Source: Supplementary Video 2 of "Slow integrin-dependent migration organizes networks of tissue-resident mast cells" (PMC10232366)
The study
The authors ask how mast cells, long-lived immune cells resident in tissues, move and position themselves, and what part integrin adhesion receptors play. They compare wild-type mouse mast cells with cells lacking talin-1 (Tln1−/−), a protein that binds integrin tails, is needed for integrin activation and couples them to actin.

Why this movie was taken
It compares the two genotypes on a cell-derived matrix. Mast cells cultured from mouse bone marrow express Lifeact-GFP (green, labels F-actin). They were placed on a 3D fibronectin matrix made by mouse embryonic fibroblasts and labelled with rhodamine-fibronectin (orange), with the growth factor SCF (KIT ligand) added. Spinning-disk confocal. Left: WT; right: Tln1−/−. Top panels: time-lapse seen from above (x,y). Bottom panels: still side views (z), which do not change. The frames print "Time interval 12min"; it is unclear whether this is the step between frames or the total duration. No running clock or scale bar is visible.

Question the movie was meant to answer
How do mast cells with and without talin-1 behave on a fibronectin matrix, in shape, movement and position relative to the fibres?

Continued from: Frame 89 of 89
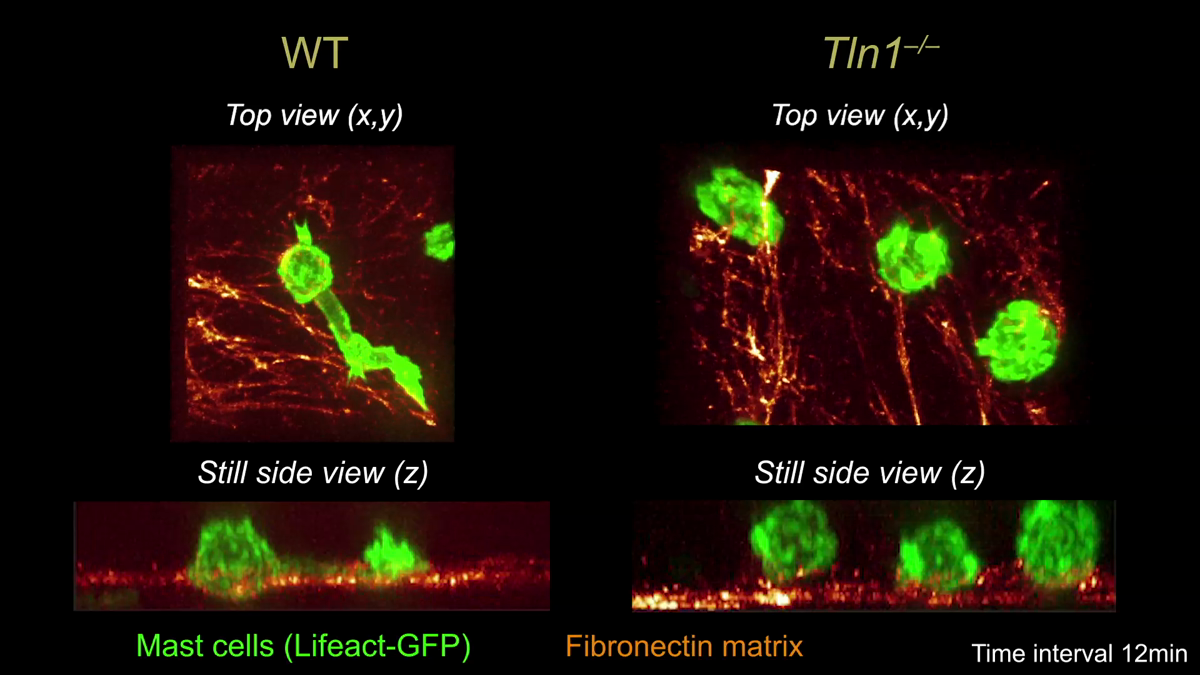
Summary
Mast cells assemble cortical F-actin continuously, and talin-1 is known to activate integrins and link them to that actin so that cells can grip fibronectin. Times are given as frame numbers because the printed "12min" is ambiguous; frames 40–89 hold only about 26 distinct images. The wild-type cell kept a body, stalk and branched end throughout, with the branch point in place. It drew in its body's far edge by frame 50, and as it did so the released fibres sprang back while those against its flank were dragged toward the stalk. The body crept further toward the stalk until about frame 67 as the branched end extended an arm, which met a fibre's end by frames 69–71. The arm partly withdrew by frame 79 and thickened again by frames 87–89 without regaining its full reach, as the body put out a forked stub on its opposite side. The body ended about half its width nearer the branched end. The three talin-1-deficient cells in view throughout stayed compact while making and losing lobes and ruffles. One shifted by most of its diameter between frames 40 and 50, then hovered by the thick fibre; the other two barely travelled. Cortical remodelling therefore persists without talin-1, but anchored elongation was not seen.

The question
The movie answers partly. Shape is the clearest part: the wild-type cell is elongated and branched, whereas knockout cells are rounded with mostly short-lived protrusions (frames 40, 67, 89). Position is partly answered: the wild-type cell lies along fibres, reaches into the layer and moves fibres, while knockout cells sit mostly above it, touching at their bases, with no comparable fibre displacement around them. The depth evidence is one unchanging side view, so it cannot show changes over time. Movement is not settled. The wild-type body advances about half its width without sustained travel, and the largest early shift belongs to a knockout cell (frames 40–50), which could be crawling, rolling or drift. Only one wild-type cell is fully in view.

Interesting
First, the wild-type body rounds up between frames 44 and 50 with opposite fibre movements: the patch it leaves recoils away, and fibres it still touches follow it and stay displaced. This suggests that adhesions fail locally under real traction, as reported for fibroblasts on deformable fibres (PMC6414652). The movements are small but well above those of distant fibres; the role of adhesions is inferred. Traction microscopy with tagged talin or paxillin, and laser cutting of the stalk, would test it; a membrane or nuclear label would confirm that this is one cell.

Second, the wild-type arm retreats from a fibre's end and then rebuilds along the same fibre (frames 69, 79, 89), though its tip regains only part of the lost reach. Fibres, or adhesion remnants left on them, may guide repeated probing. The cause is a guess; imaging paxillin during retraction on patterned fibronectin lines would test it.

Third, two knockout cells keep some contact with fibres: one lingers at the thick fibre (frames 50–89), and the middle one holds a fine spike along a fibre from about frame 69 to 81. This suggests weak talin-independent contact or, for the first, physical trapping. Confidence is low. Gentle flow, β1-integrin blockade and fibronectin-free matrix could separate these.

